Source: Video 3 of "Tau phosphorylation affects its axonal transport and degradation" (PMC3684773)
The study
The authors express normal human tau, or tau mutated to mimic permanent phosphorylation or to prevent it, in cells. They compare microtubule binding, behaviour in axons and breakdown of each form.

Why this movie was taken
It is one of three example movies, each showing a different tau form (wild type, E18tau, E27tau). This one shows E27tau, the longest human brain tau isoform (2N4R) with 27 serine/threonine residues changed to glutamate to mimic phosphorylation. It is fused to EGFP, so the grey signal reports where the tagged tau is; nothing else is labelled. The cells are cortical neurons from embryonic day 18 rats, transfected after 5 days in culture and filmed live 48 h later at 37 °C by widefield epifluorescence (100× oil objective). Single panel. The methods give one image every 1–2 s for 2–4 min; the exact interval for this file is not stated and no clock is printed. Scale bar 5 µm.

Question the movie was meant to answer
How does fluorescent E27tau in the axon behave over time: does any of it change position, and if so, how much, where and in what manner?

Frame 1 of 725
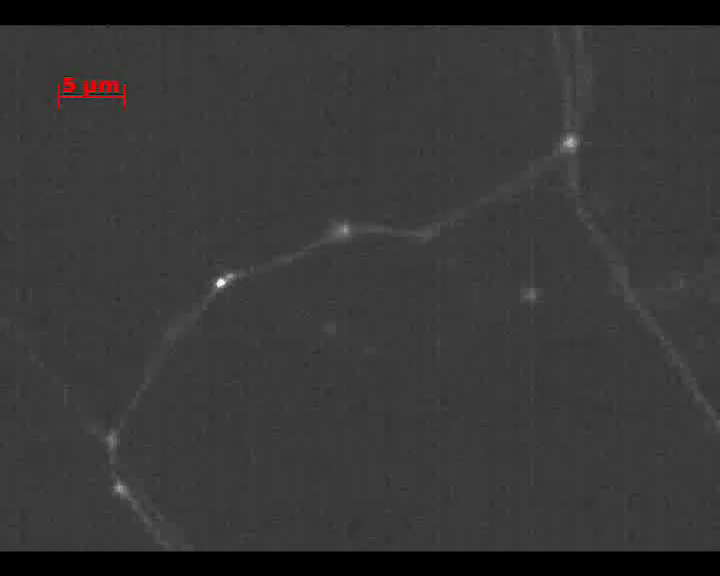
Cortical neurons move proteins made in the cell body out along thin axons, on microtubule tracks driven by kinesin and dynein. In other work, most axonal tau is bound to those microtubules at any moment, but it stays on one site for only tens of milliseconds before hopping on (PMC9205779), so it can still spread by diffusion; a fraction is thought to advance as slow transport, in which brief fast runs are separated by long pauses. Phosphorylation generally weakens tau's grip on microtubules. E27tau carries 27 glutamates that imitate this state, so the movie asks whether tau with a presumably weakened hold travels along the axon, stays put or spreads out.

At the start, E27tau-EGFP fills the neurites with a faint, continuous signal, as expected for a pool that is dissolved or loosely bound along the shaft. On top of this sit a few concentrated foci: one very bright, compact spot with a dim shoulder, a broader and softer one about 10 µm along the same process, one where processes meet or branch, and two more at the far end. Of these last two, the dimmer sits at a sharp bend where a third, fainter process also joins or crosses, and the brighter lies just past it. These foci could be tau riding with cargo, tau in small assemblies, or simply varicosities and crossings, where a thicker axon or overlapping processes hold more protein. A single frame cannot separate these, nor show which way the cell body lies. The isolated spot off the axon has no visible link to this process.

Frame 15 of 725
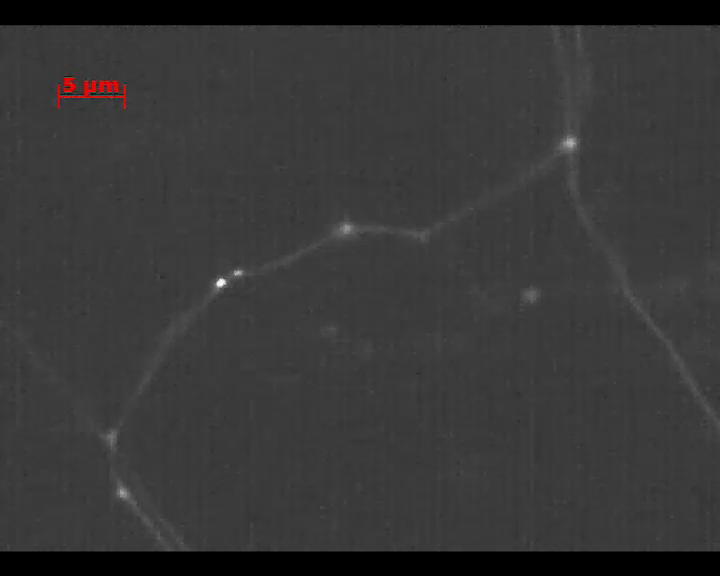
Most E27tau-EGFP holds its place, but a small amount has moved a short way along the axon. A dim focus, at first little more than a shoulder on the brightest spot, separates from it and shifts toward the next focus along the process. The gap between the two grows from about 0.9 to 1.5 µm, and the small focus then stays put. Because the bright spot does not move, this is not simply the axon sliding. If the file spans 2–4 minutes, the interval lasts only a few seconds and holds just a few camera exposures, so any speed is very rough.

A brief step followed by a pause fits a motor-driven run, but random wandering or a small shape change in a swelling could also produce it. The focus just past the far bend also shifts by about 0.4 µm, possibly with its neurite. The focus at the branch or crossing stays fixed, and the faint signal along the shaft is largely unchanged.

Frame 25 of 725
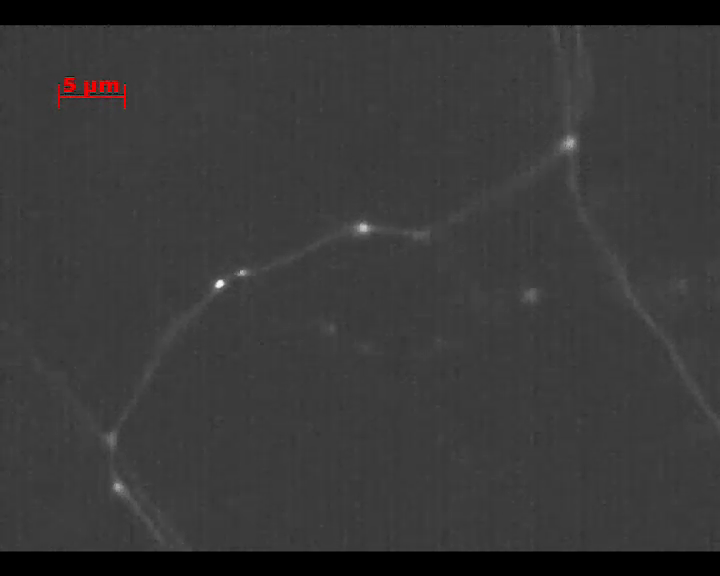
A second E27tau-EGFP focus now travels along the axon. The one about 10 µm from the brightest spot advances roughly 1.3 µm toward the branch or crossing, covering ground in two successive displacements in the same direction. The axon's kink just ahead and the brightest spot behind barely move, so neither sliding of the axon nor a fixed varicosity explains this well. The focus also sharpens as it moves: it began broad and soft and its peak is now about 1.7 times higher. It may be rising into focus or leaving a wider stretch of axon; tau gathering into the package is possible but cannot be told apart here. Either way it moves as a unit instead of spreading, probably with motor-driven cargo or a small assembly. Its average speed, very roughly 0.3–0.8 µm/s, is within the range of microtubule motors, but two steps cannot exclude random movement.

The small focus advances another 0.3 µm or so the same way. The focus past the far bend shifts about 0.6 µm toward that bend while the bend itself holds, making movement within its neurite more likely. The brightest spot and the branch focus remain anchored.

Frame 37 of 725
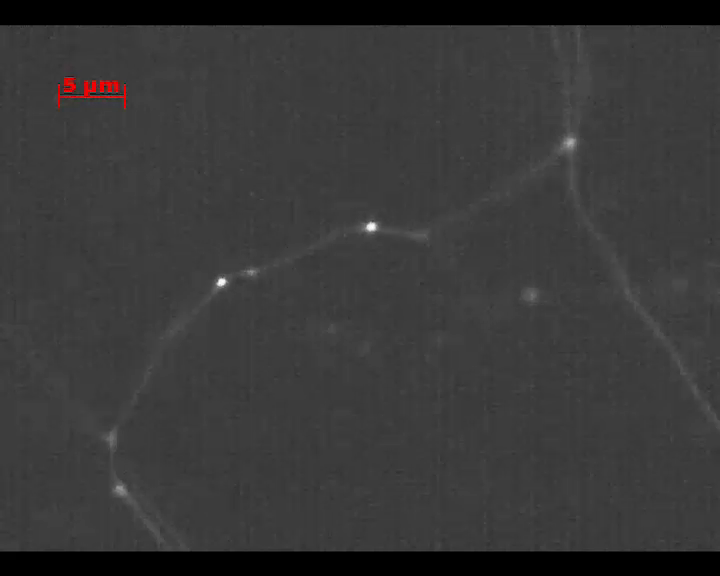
Two E27tau-EGFP foci on the axon keep moving toward the branch or crossing, but in a step followed by near-arrest. The small focus advances about 0.7 µm, widening its gap from the brightest spot from about 1.9 to 2.4 µm, and the next focus moves about 0.6 µm. Nearly all of this occurs in one early displacement, while the axon's kink stays fixed. The small focus looks dimmer and elongated along the axon, whereas the one ahead becomes sharper and about 40% brighter at its peak. Such opposite changes in neighbours fit foci sitting at slightly different depths, so defocus is likely in the small one, though tau spreading within it is not excluded.

Images appear to refresh only about every six file frames, so this interval probably spans 2–4 s. The second focus therefore averages roughly 0.15–0.3 µm/s, slower than before. Repeated same-direction steps favour intermittent motor-driven transport, but shared axonal stretch is not excluded. The brightest spot shifts only about 0.2 µm at the end. The focus past the far bend slips back about 0.3 µm, weakening the case for sustained transport there.

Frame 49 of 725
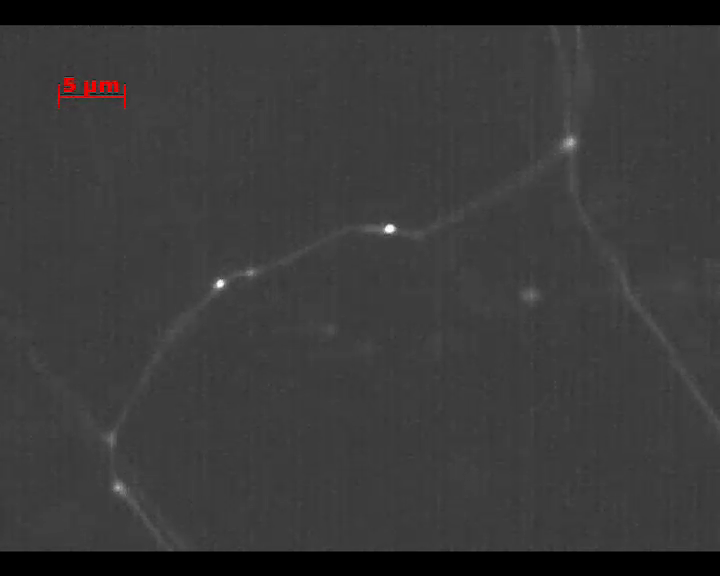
The E27tau-EGFP focus on the middle stretch of the axon makes another run toward the branch or crossing while its neighbours stay put. It first pauses, then advances about 0.3 µm, then about 1 µm in the last displacement, some 1.4 µm in all. If that final step took one camera interval of 1–2 s, it averaged roughly 0.5–1 µm/s, within the range of motor transport.

The smaller focus stays about 2.4 µm from the brightest spot, so the two no longer move together. The axon's kink shifts slightly toward the advancing focus, not away from it. Both observations weaken the shared-stretch explanation and favour a discrete package, probably pulled by motors in runs separated by pauses. Faint E27tau signal trails behind the focus; this could be tau left along the shaft, but blur during exposure would look similar. The foci at the branch and far bend remain essentially anchored.

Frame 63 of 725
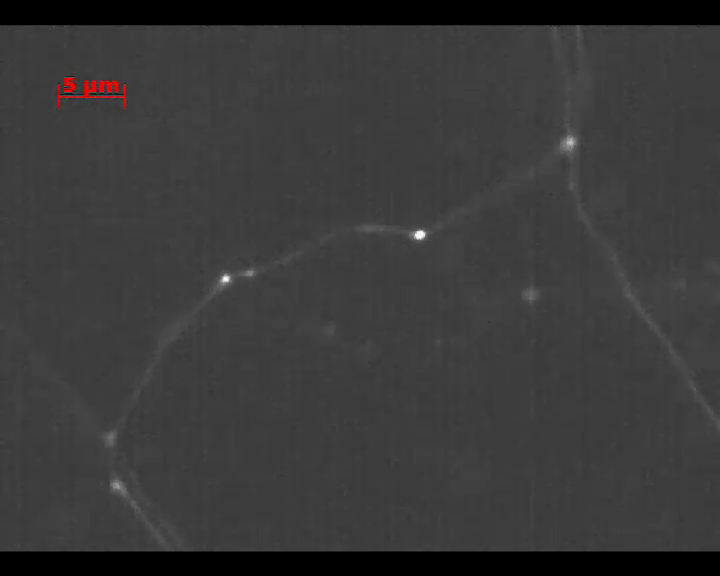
The E27tau-EGFP focus on the middle axon resumes its run, covering about 2.3 µm to the kink that lay ahead of it. After holding still, it makes steps of about 1.4 and 0.9 µm toward the branch or crossing, then pauses. If each step took one camera interval, it averaged roughly 0.5–1.4 µm/s. It stays compact and follows the axon's existing path, so a package probably pulled by motors remains the best reading, whether tau rides on cargo or forms a small assembly.

The spot first called the brightest, previously treated as anchored, also moves: during the second step it advances about 0.6 µm the same way while the small focus ahead stays put, narrowing their gap from about 2.5 to 1.9 µm. Local axon flexing could contribute.

The faint signal behind the runner remains in place after it leaves, so exposure blur no longer explains it. It may be tau left behind or a slightly thicker stretch of axon.

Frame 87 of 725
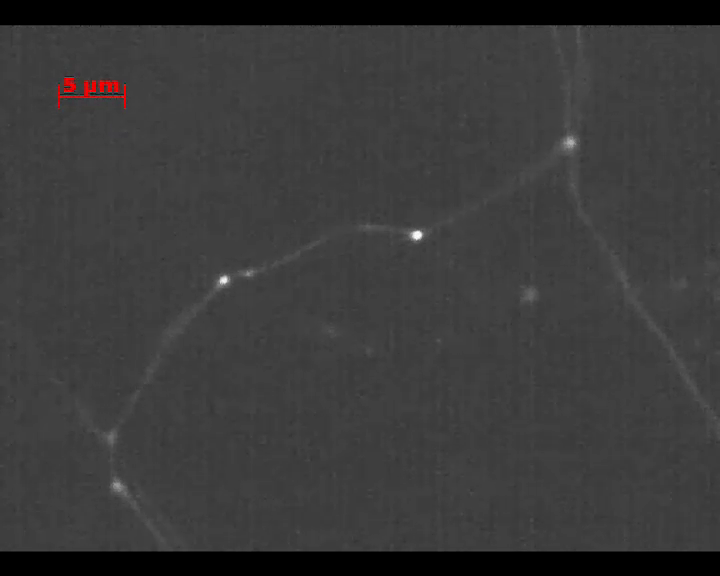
The E27tau-EGFP focus on the middle axon has stalled near the kink and now rocks in place instead of running on. It first edges about 0.6 µm further toward the branch or crossing in two small steps, then slips back about 0.8 µm, ending some 0.2 µm behind its starting point. This is its first clear reversal. The faint patch trailing it and the small focus behind shift much less, so flexing of the axon probably does not account for all of the movement.

The focus stays compact, so the tau has not visibly dispersed. The package may be held by motors pulling in opposite directions, or be loosely tethered and jostling during a pause; the frames cannot separate these. The spot first called the brightest also slips back about 0.2 µm, little more than jitter, and its brief softening looks like defocus. The branch focus and shaft signal are unchanged, so most E27tau shows no net redistribution here.

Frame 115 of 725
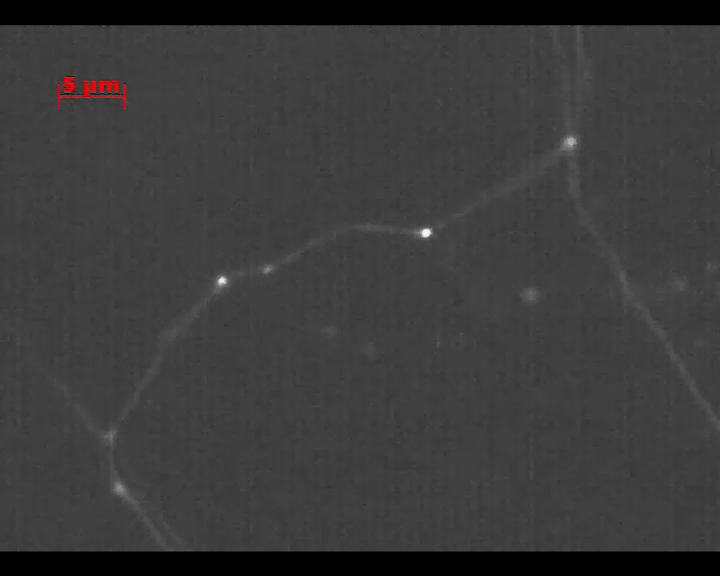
The small E27tau-EGFP focus now creeps along the axon toward the branch or crossing while the spot behind it stays almost fixed. Their gap widens from about 2 to 3.6 µm, mostly in successive small gains of up to 0.5 µm, with a brief pause midway. If the interval lasts about 5–9 s, the focus averages roughly 0.15–0.3 µm/s, slower than the middle focus's earlier runs. Repeated forward gains make intermittent motor-driven movement more likely than random wandering.

The small focus looks stretched midway but is compact again at the end, which weakens the earlier idea that its tau was spreading; blur or a change of focus is more likely.

The middle focus still wavers, slipping back once, then advances about 0.6 µm in the last step, for a net gain of about 0.7 µm. The small focus makes a similar step at that moment, so brief local stretch may contribute there, though not to the earlier creep. The shaft signal and the branch focus show no net redistribution.

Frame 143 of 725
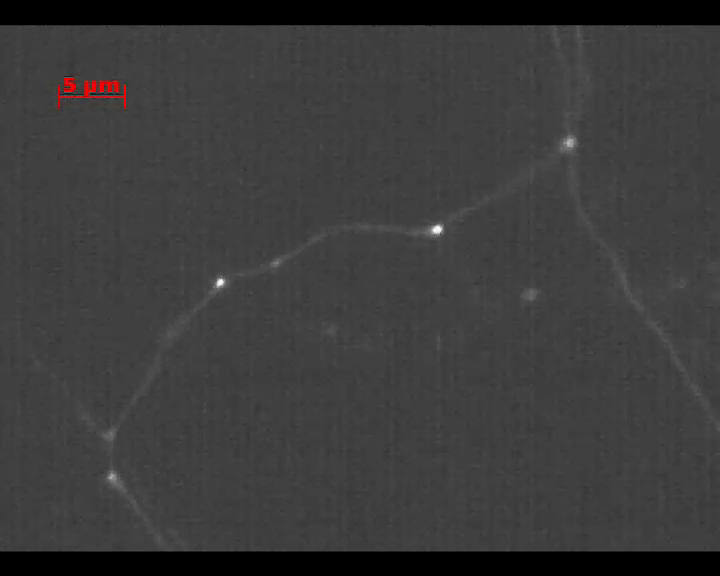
Three E27tau-EGFP foci move short distances in the same direction along the axon, each on its own schedule. The small focus moves first, stepping about 0.4 µm and then slowing. The middle focus barely moves until late, when it gains about 0.7 µm in two steps, leaving the kink for the straight stretch to the branch. Because their timing differs and the spot behind slips back about 0.2 µm, shared axonal stretch is an unlikely explanation for all of it. Separate packages, probably pulled by motors of the same directional class, fit better, though the cell body's direction, and so kinesin versus dynein, remains unknown.

The focus past the far bend creeps about 0.9 µm toward that bend, which stays fixed. Its earlier slip back now looks more like a brief reversal than evidence against transport, although local neurite flexing could contribute.

The branch focus stays anchored and the shaft pool persists, so only a small fraction of E27tau is visibly moving.

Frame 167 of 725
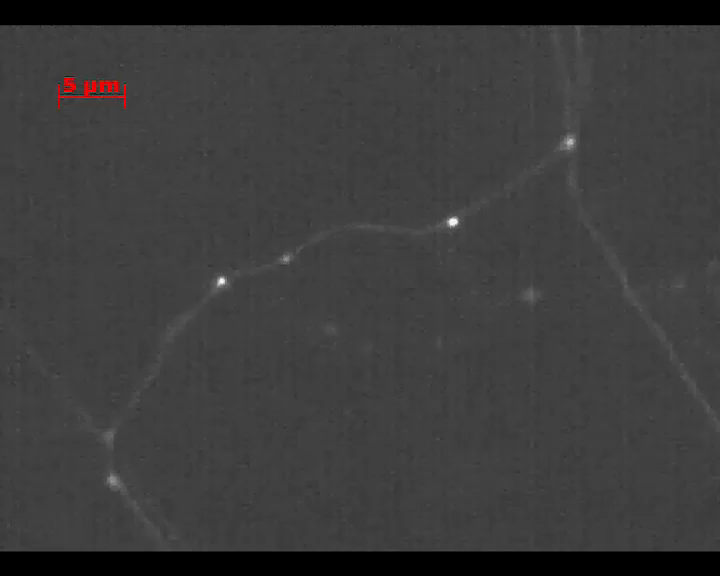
Two E27tau-EGFP foci resume their advance toward the branch or crossing after a shared pause, then part company. The small focus moves first, about 0.6 µm in one displacement and a further 0.2–0.3 µm, then stops. The middle focus starts with only about 0.3 µm, follows with about 0.6 µm, pauses, and gains another 0.4 µm while the small one is at rest. It covers about 1.3 µm in all, leaving the kink behind on the shaft. If a refresh takes 1–2 s, its largest step averages roughly 0.3–0.6 µm/s.

The overlapping start could reflect brief local stretch, but the kink between them, the branch focus and the spot behind scarcely shift, so separately pulled packages, probably motor-driven, fit better. This also shows that the middle focus's earlier stall and reversal at the kink was a pause, not permanent trapping.

The focus past the far bend slips back about 0.5 µm in one step, just as the small focus steps forward, then recovers about 0.2 µm. Opposed movements at the same moment argue against the whole axon sliding, but this reversal leaves sustained transport at the far bend uncertain. The shaft pool persists without visible redistribution.

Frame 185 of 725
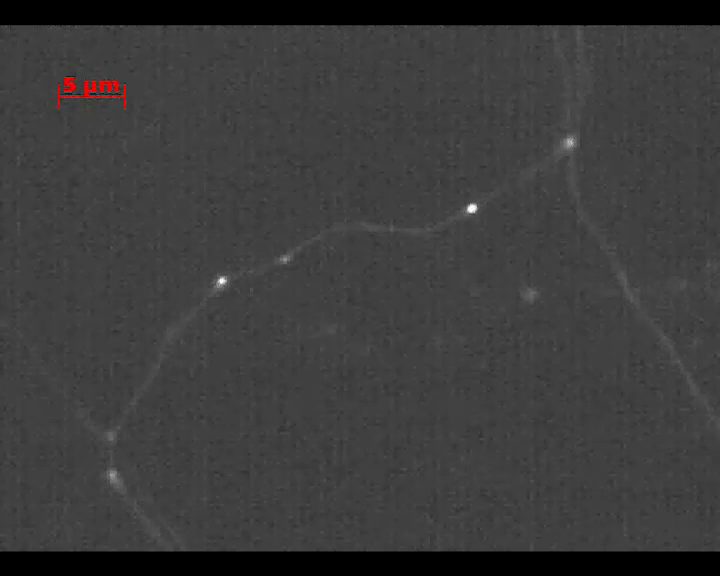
The middle E27tau-EGFP focus makes its steadiest run so far, covering about 1.7 µm along the straight shaft toward the branch or crossing and closing that gap from about 10.5 to 8.8 µm. It advances in three successive, similar gains of about 0.5-0.7 µm, with no full-refresh pause or reversal. At 1-2 s per refresh, that averages roughly 0.3-0.6 µm/s.

The small focus stays at rest, as do the spot behind it and the branch focus, so local stretch cannot easily account for this run. It fits a package probably pulled by one class of motor that now works largely unopposed, unlike the tug or loose jostling suspected at the kink. The focus remains compact, with no clear new trail, so there is no sign of tau being shed.

The focus past the far bend edges about 0.3 µm closer to the bend, too little to settle whether it is transported. The shaft pool again shows no net redistribution.

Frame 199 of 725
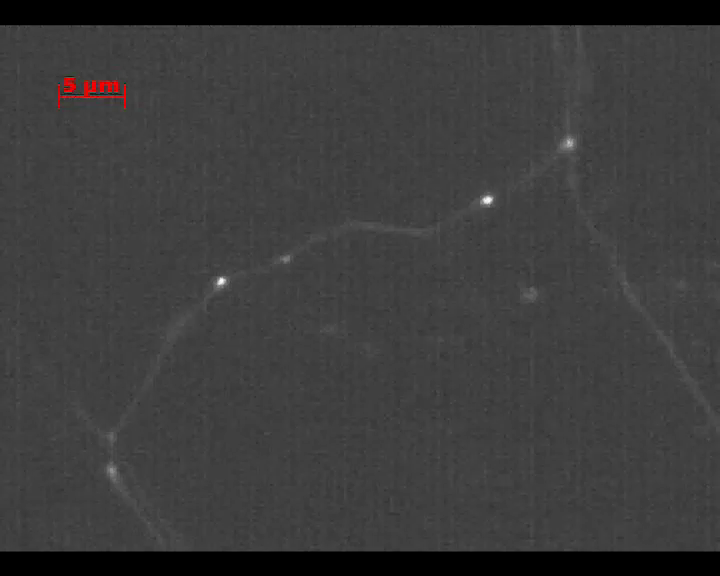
The E27tau-EGFP focus on the middle axon keeps heading for the branch or crossing but slows down. It gains about 0.7 µm at first, then only about 0.3 and 0.2 µm, for roughly 1.3 µm in all, and the gap shrinks from about 8.8 to 7.4 µm. At 1–2 s per refresh, the rate falls from roughly 0.3–0.7 to 0.1–0.3 µm/s. The small focus, the spot behind it and the branch focus stay put, so this again is not explained by axonal stretch. Fewer engaged motors, an opposing motor or an obstacle could each slow such a package; the frames cannot distinguish them.

The focus past the far bend edges another 0.4 µm or so toward that bend, mostly late, while the bend holds. Together with its earlier small gains, this makes slow, intermittent net movement there more plausible, though local flexing is still possible. The faint shaft pool shows no net redistribution.

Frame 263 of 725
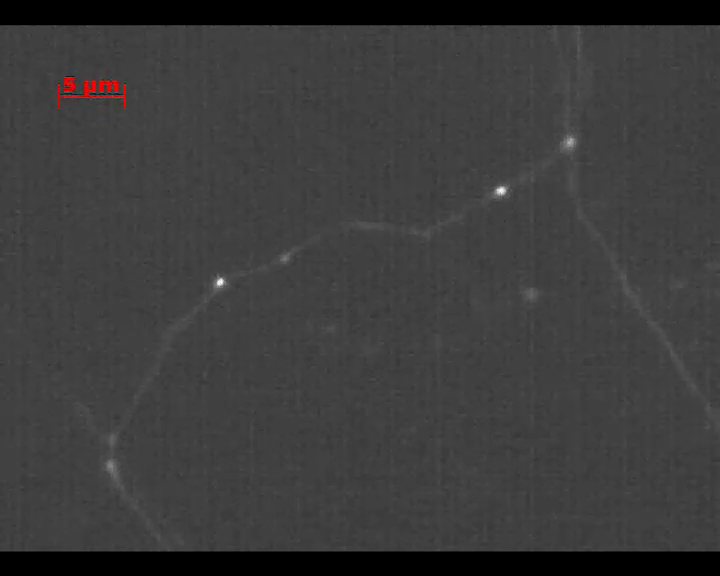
The motor-like runs of the middle E27tau-EGFP focus give way to a slow creep toward the branch or crossing. It gains about 1.2 µm over an interval more than four times longer than the last, closing the gap from about 7.5 to 6.3 µm. The creep itself decelerates: nearly half the distance is covered in the first third of the interval, in gains of no more than about 0.3 µm per refresh, with no clear reversal. If refreshes take 1–2 s, the average is only about 0.06–0.12 µm/s, several times slower than its earlier run. The package is probably pausing between short pulls or dragging against a tether or opposing motor; the frames cannot separate these. Its compactness argues against its tau dispersing.

The focus past the far bend first holds, then slips back about 0.5 µm in one step, then approaches the bend by some 0.8 µm in successive gains while the bend barely shifts. It thus repeats its earlier pattern of slow advance, abrupt slip and renewed advance, strengthening the case for intermittent transport. The small focus, the spot behind it and the branch focus stay essentially put, and the shaft pool shows no net redistribution.

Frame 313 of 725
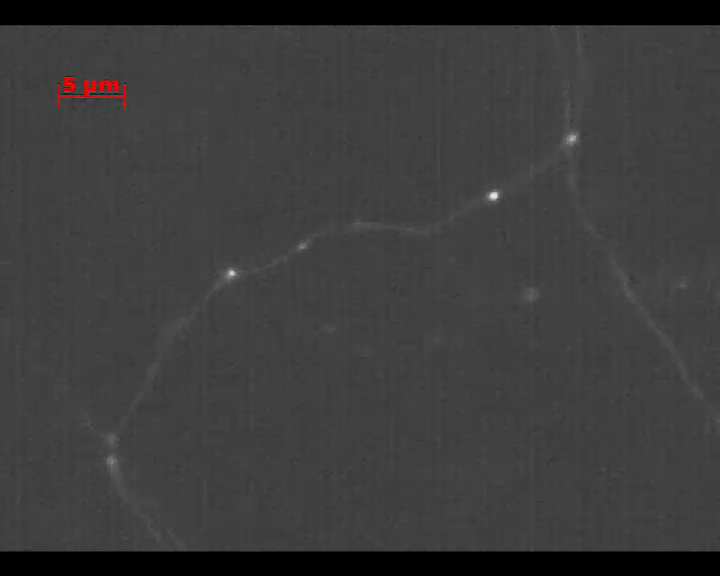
Two long-resting E27tau-EGFP foci restart together, while the middle focus stops and finally reverses. After little change, the small focus jumps about 1.2 µm toward the branch or crossing as the spot behind it advances about 0.7 µm. Both then nearly halt, after net gains of about 1.6 and 1.1 µm. Their shared timing suggests that local axonal stretch or sliding contributed, but the thicker stretch ahead shifts much less and their gap widens by about 0.5 µm, so motor-driven steps remain plausible. The spot behind is therefore mobile after long rests, not permanently anchored. It softens after its step, more likely from defocus than from tau loss.

The middle focus holds still until the end, then slips back about 0.7 µm, undoing part of its slow creep. Opposing motors or recoil on a tether could do this; the branch focus, drifting only about 0.3 µm the other way, does not explain it. The focus past the far bend nets about 0.4 µm toward that bend, with wavering, and the shaft pool persists.

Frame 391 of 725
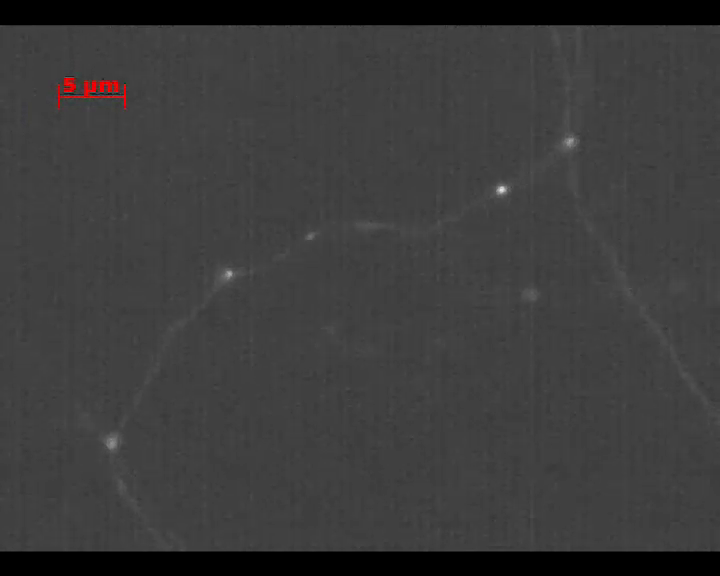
The E27tau-EGFP focus past the far bend probably completes its intermittent journey to the bend. It starts about 1.6 µm short of the dim focus there, blurs with it into a streak through most of the interval, and ends on it as one compact spot, with no focus left at the earlier site. The dim focus has not moved so far and sits where a third, fainter process meets the axon, so it is probably an overlap or swelling at that junction, not a second package. The combined spot is roughly as bright as the two were separately, as expected if the package simply lies on top of it, though exchange of tau cannot be excluded. This strengthens the case for net transport over neurite flexing, but the streaked phase hides the path.

The small focus jumps about 0.8 µm toward the branch or crossing, creeps a further 0.6 µm or so, then slips back about 0.6 µm. The spot behind only jitters, so the small focus now moves independently rather than by shared stretch; opposing motors or a tether could explain its reversal.

The middle focus regains about 0.7 µm in two early steps, then rests about 6.3 µm from the branch. This undoes its last slip, so that reversal was brief and not a change in its direction of travel. The shaft pool shows no clear redistribution.

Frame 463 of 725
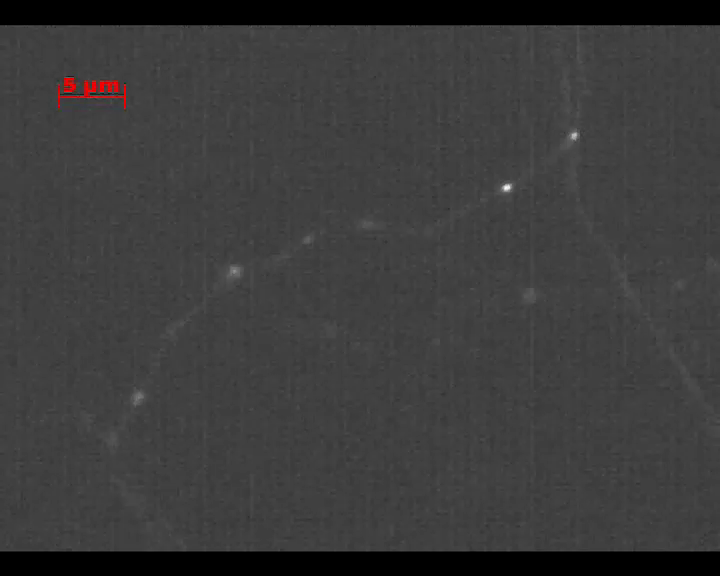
An E27tau-EGFP package leaves the far bend and runs up the axon toward the spot behind. After resting at the bend for roughly the first half of the interval, it stretches away, separates and covers about 3.7 µm in successive gains of about 0.3–0.9 µm, with no reversal. At 1–2 s per refresh, that averages roughly 0.35–0.7 µm/s, similar to the middle focus's steady run and much faster than this package's slow approach to the bend. It is probably motor-driven.

A dim focus stays at the bend, so local sliding cannot explain the departure. It is only slightly dimmer than the bend focus before the package arrived, a loss in line with the general fading of the signal. The simplest reading is therefore that the package which arrived is the one that left, after a stopover on a fixed swelling or crossing, leaving no measurable extra tau there.

The middle and branch focus shift together by about 0.4–0.5 µm, keeping their gap near 6.4 µm, which suggests movement of the neurite rather than transport. The spot behind advances by a similar amount while the small focus slips back slightly. The spot first blurs to about half its peak brightness, then partly sharpens again by the end, supporting defocus over tau loss.

